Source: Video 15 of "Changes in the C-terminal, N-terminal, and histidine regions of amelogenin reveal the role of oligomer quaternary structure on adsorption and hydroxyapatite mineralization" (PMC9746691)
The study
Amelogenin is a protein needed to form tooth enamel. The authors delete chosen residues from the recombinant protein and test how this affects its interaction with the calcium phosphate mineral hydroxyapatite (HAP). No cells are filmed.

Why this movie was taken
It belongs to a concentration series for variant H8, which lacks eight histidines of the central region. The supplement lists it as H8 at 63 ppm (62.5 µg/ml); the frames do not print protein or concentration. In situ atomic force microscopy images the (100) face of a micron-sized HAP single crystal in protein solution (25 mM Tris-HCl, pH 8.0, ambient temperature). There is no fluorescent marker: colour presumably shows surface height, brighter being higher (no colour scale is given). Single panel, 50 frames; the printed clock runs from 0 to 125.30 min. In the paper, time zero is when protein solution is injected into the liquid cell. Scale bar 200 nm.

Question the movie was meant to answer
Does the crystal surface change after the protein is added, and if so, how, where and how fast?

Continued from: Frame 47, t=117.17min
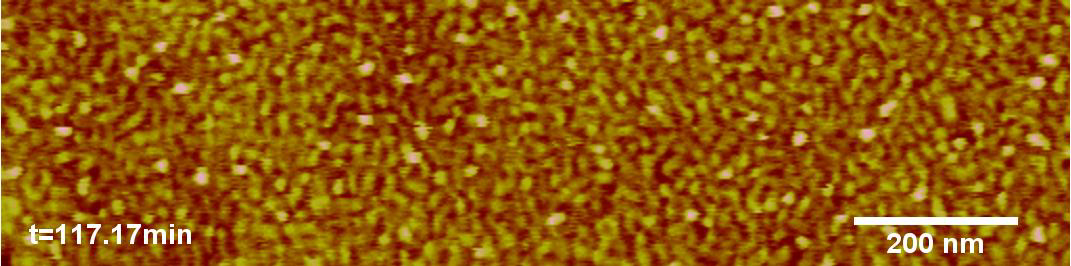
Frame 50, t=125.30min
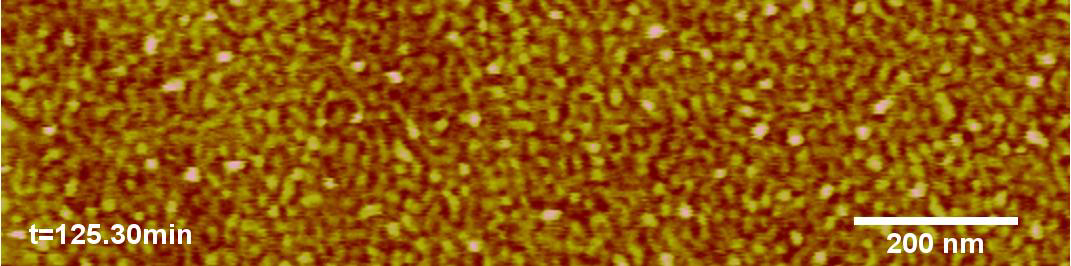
H8 ends the movie as a near-saturated layer held on hydroxyapatite, with about the same number of tall assemblies over these last 8 min, 44 then 46. They keep their neighbours while the field shifts by about 5-14 nm, most toward the left margin, a smooth gradient that fits scanner or sample drift rather than protein sliding.

Two assemblies just right of centre, tall at 117 min, have sunk by 125 min, while sites toward the far right, lower centre and lower left rise. The oblique assembly left of centre drops for one scan and is back by 125 min, so its protein probably stayed. A curved ridge about 35-40 nm across, left of centre, recurs in all four scans, though incomplete in some; it is one lasting local contact at most, not wider order.

Over two hours, the visible change is fast protein adsorption, mostly within minutes, then a slow build-up of isolated tall assemblies, from about 5 at 25 min to about 46 now, most of which stay once formed. The layer's fine pattern also survives longer late in the movie than early on, so the coat seems to settle, though steadier tip contact could add to this. Mineral growth or dissolution beneath the coat remains untested.

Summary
H8 amelogenin, lacking eight central histidines, coats the (100) face of hydroxyapatite quickly and stays there. At 0 min the mineral shows broad terraces, ragged edges and a few particles. By 2.13 min assemblies about 10-25 nm wide crowd it; by 5.28 min the wider gaps have closed, and 8.25 min shows little further change. The layer probably limits itself as open sites run out. In other work, amelogenin nanospheres disassemble on charged mica, and layers on apatite are thinner than the nanospheres in solution (PMC4109566), so these assemblies may be smaller than the dissolved ones.

A second, much slower process follows. Isolated taller assemblies appear from 18-30 min, and in the part of the face kept in view they rise from about 5 at 25.28 min to 23 at 43.30, 28 at 75.83, 45 at 88.78 and 46 at 125.30 min. Many reach full height within a scan or two and then persist: about three-quarters of those standing near 43 min are still there at the end. Scan-to-scan flicker is superimposed, which makes short intervals look balanced. The layer between them keeps the same roughness, so a simple contrast change does not explain the rise.

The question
The surface does change after H8 is added: protein covers the visible face. The 0, 2.13 and 5.28 min frames show most of this, and 8.25 min shows it levelling off. Binding is spread over terraces rather than confined to steps. Later change is slow and scattered, as 43.30, 75.83, 88.78 and 125.30 min show, and builds up extra protein height without a continuous second layer.

The paper's companion movies support real addition. H8 at 31 ppm forms the layer but almost no tall assemblies in 95 min, whereas at 125 ppm they grow from a few to well over a hundred in two hours. This film at 63 ppm lies between.

The sampling is too coarse for a binding rate, and height is uncalibrated. The movie cannot show whether the mineral beneath grew or dissolved. It shows that the eight histidines are not essential for adsorption, not whether they affect its strength.

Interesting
Tall assemblies double after 43 min without spreading or clustering. H8 probably stacks on its own first layer at rare, scattered sites, more often at higher concentration. I have moderate confidence, because tip changes could still add to the count, especially near 36 min. Calibrated height histograms, and replacing the solution with protein-free buffer at 40 min, would test it.

Full-length M179 at 125 ppm shows very few such assemblies in its companion movie, while H8 at the same concentration shows many. Losing the histidines may therefore favour stacking. Confidence is low, with one movie each and possibly different imaging conditions; repeats on one crystal with one tip would settle it.

Several assemblies keep their neighbours for over 80 min, including the elongated one toward the left, so binding is probably multivalent with slow release. Meanwhile the fine pattern of the layer is slowly lost over tens of minutes, faster early than late, so smaller neighbours may shift or exchange before the coat settles. Better tip contact could mimic the settling. Rinsing, or adding labelled H8 to a finished layer, would separate exchange in place from retention.

